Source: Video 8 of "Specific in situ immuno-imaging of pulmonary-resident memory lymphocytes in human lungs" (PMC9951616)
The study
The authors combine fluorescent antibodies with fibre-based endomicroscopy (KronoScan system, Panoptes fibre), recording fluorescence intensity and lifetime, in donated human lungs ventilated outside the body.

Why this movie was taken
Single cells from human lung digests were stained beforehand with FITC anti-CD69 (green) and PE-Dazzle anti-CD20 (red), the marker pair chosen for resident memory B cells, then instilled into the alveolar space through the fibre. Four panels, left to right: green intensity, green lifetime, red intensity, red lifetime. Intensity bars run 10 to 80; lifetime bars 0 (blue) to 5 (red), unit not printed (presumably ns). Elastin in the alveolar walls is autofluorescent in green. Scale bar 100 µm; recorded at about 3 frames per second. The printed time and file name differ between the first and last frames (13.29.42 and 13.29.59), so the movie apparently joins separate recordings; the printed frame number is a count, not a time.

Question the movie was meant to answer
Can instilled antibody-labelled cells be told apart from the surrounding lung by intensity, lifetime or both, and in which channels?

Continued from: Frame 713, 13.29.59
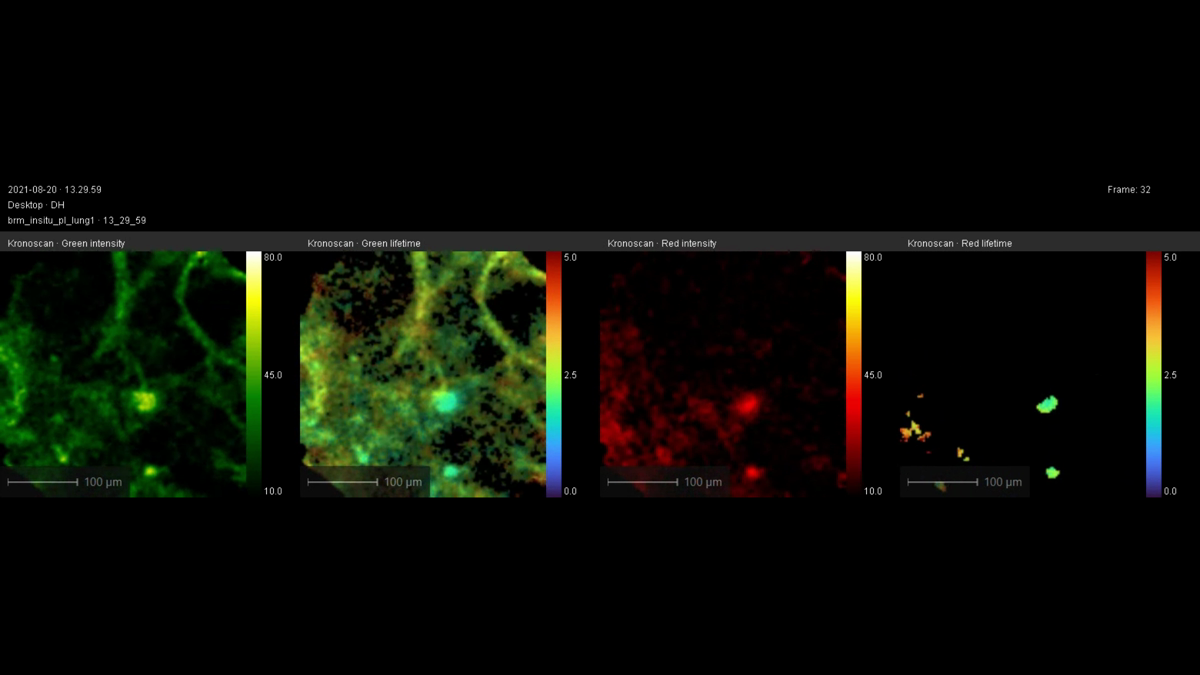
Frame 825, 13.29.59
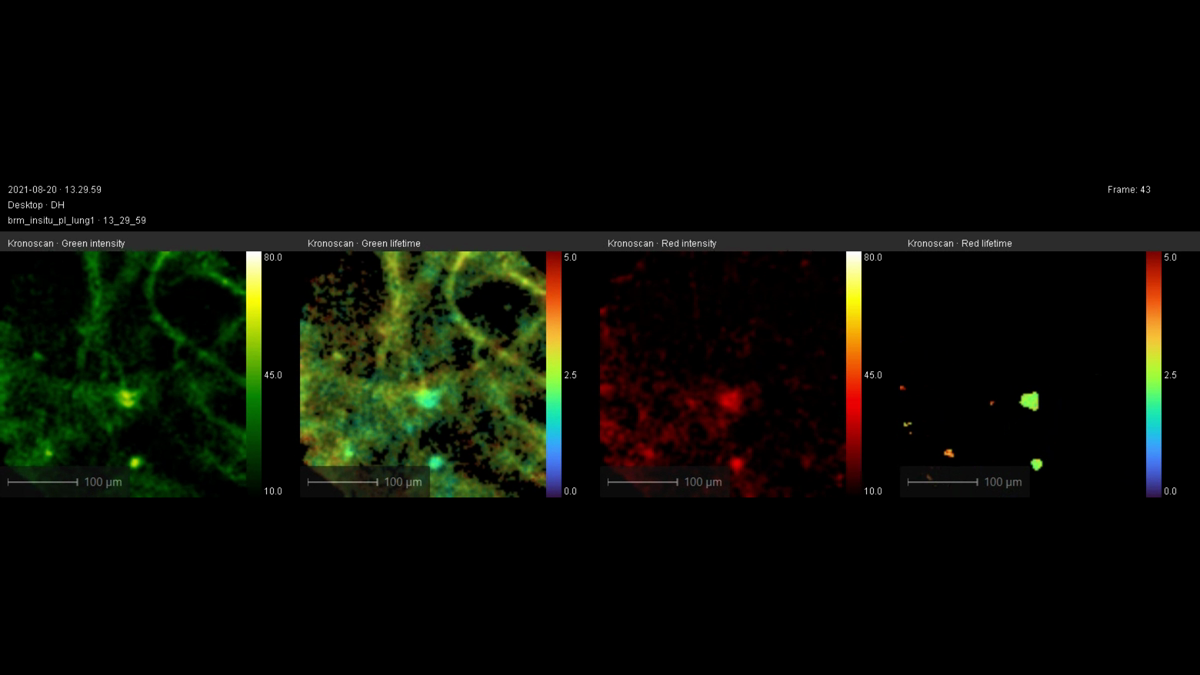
The lung has slipped past the fibre again, carrying both candidate labelled cells or clumps with it. They hold nearly still at first, then jump about 20 µm over two acquired frames, most of it in the first, and creep only a few micrometres over the remaining two to three seconds. The upper elastin strand, its foot and the curved band jump by much the same amount, 20 to 24 µm, so the slip is close to a block movement. The walls then creep a further 10 µm or so while the candidates nearly stop. A stick-slip release, with the fibre tip gripping nearby tissue, would probably explain this. The candidates also end about 6 µm closer together, so the wall between them was compressed or tilted slightly. Their shared jump fits attachment, although the thin septum is now too faint to confirm it.

Both hold a FITC lifetime of 1.9 to 2.1 and read 2.3 to 2.6 in PE-Dazzle, so the main candidate's earlier 2.1 to 2.2 was probably at the low end of measurement scatter. The small FITC-bright spot that travels with them appears to be the earlier third patch; it reads about 3.2 to 4.2 in PE-Dazzle, favouring autofluorescence. The first loop's signal has largely left the field.

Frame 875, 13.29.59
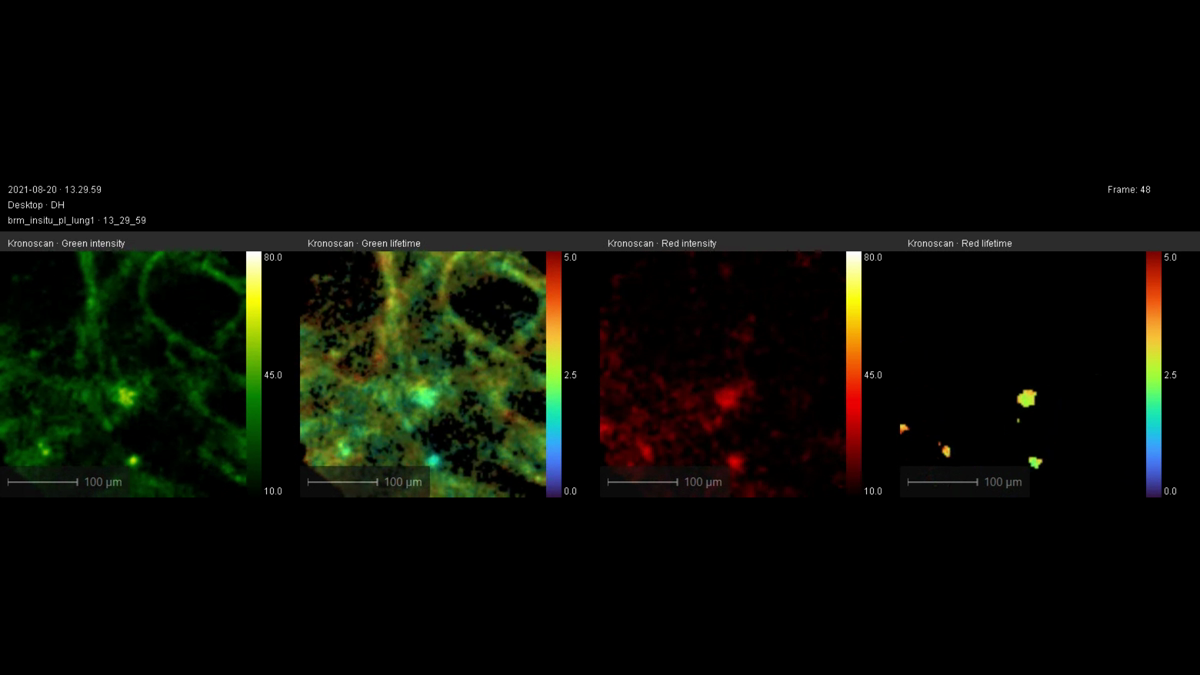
The alveolar wall has almost come to rest after its last slip. Over five acquired frames (under two seconds), both candidate cells or clumps stay within about 6 µm, while the elastin strand and curved band creep about 5 to 10 µm in the earlier direction. This probably is the tail of passive relaxation, with tissue near the candidates still held by the fibre tip. Thin strands below the strand's fork sharpen intermittently toward the main candidate, keeping wall attachment plausible.

The main candidate dims slightly in the FITC channel, and its lifetimes lengthen: FITC from 1.9 to about 2.05, PE-Dazzle from 2.3 to about 2.8 with a longer rim. The nearby elastin strand also reads longer, from about 2.5 to nearly 3 in FITC, so wall signal mixing in as focus shifts, or fewer photons, is likelier than loss of label. The second candidate stays near 1.8 and 2.4, so the change is local and not a drift of the whole measurement.

The small FITC-bright spot still reads about 3.5 in PE-Dazzle, which further supports autofluorescence.

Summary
The distal lung is a mesh of airspaces divided by thin septa, whose elastin fibres stretch and recoil with ventilation. Pre-stained digest cells were added from the airspace side, so they report label detectability, not resident behaviour. In the 13.29.42 recording, count 44 showed mainly elastin; a flare at count 46 and a bright two-lobed body later had tissue-like PE-Dazzle lifetimes and are doubtful as cells. By count 59, diffuse fluorescence filled the airspace, probably fluid carrying dye or out-of-focus cells, or tissue pressed to the fibre. A compact candidate appeared at count 62 and remained beside a septum as the haze thinned (count 70). In the 13.29.59 recording a similar candidate, probably the same one, stayed near a thin strand, and a second was carried into view, with both present at count 48. The lung moved in sudden, nearly block-like slips of 20 to 30 µm that carried the candidates along, separated by slow, uneven creep of the walls around them. This is passive mechanics; the movie shows no crawling, division or immune response.

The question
Partly. FITC intensity alone fails: an elastin junction matches the candidate's brightness at count 70. FITC lifetime helps, about 1.7 to 2.2 in the two main candidates against about 2.6 in elastin (mostly 2.3 to 3), but the loop interior and small unassigned spots also read near 2. The PE-Dazzle channel separates best when its intensity is combined with lifetime: mostly 2.1 to 2.7 in the candidates against about 2.8 to 4 in wall. The gap is clear at count 70 (2.3 against 3 to 3.5) but narrow at counts 19 and 48, when the main candidate reads 2.7 to 2.8 while the second stays near 2.3 to 2.4. In the study's dish recording from the same day, cells stained with this pair read about 1.7 and 2.1, so the two candidates resemble stained cells, shifted toward tissue values, probably by wall signal mixing in. Without unstained or single-stained cells in this lung, the movie shows distinguishable objects, not proven CD69⁺CD20⁺ B cells.

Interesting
First, candidates remain beside septa and ride with them through repeated slips, suggesting adhesion after instillation. I am moderately confident they are coupled to tissue, but not that receptors hold them: the fibre tip or fluid could trap them. Comparing cells with inert beads, with and without integrin blockade or gentle washing, would test this.

Second, the two candidates differ in size. Stained cells in the dish look about 12 to 20 µm across through this fibre, so the second candidate, 15 to 20 µm, could be one cell, while the main one, about 30 µm, is more likely a clump or a macrophage that took up label. Confidence is low to moderate. Nuclear staining, CD68 and CD19 counterstains and confocal imaging of the same site would separate these.

Third, several spots have short FITC lifetimes but an unsteady PE-Dazzle signal: one between the two candidates reads anywhere from 2.1 to 3.7, and the patch beside the elastin loop stays near 3. They could be dim cells, free dye on the wall, or autofluorescence with too few photons for a firm lifetime. Confidence is low. Imaging the same region before instillation, then after unstained cells, free dye and stained cells, would test it.

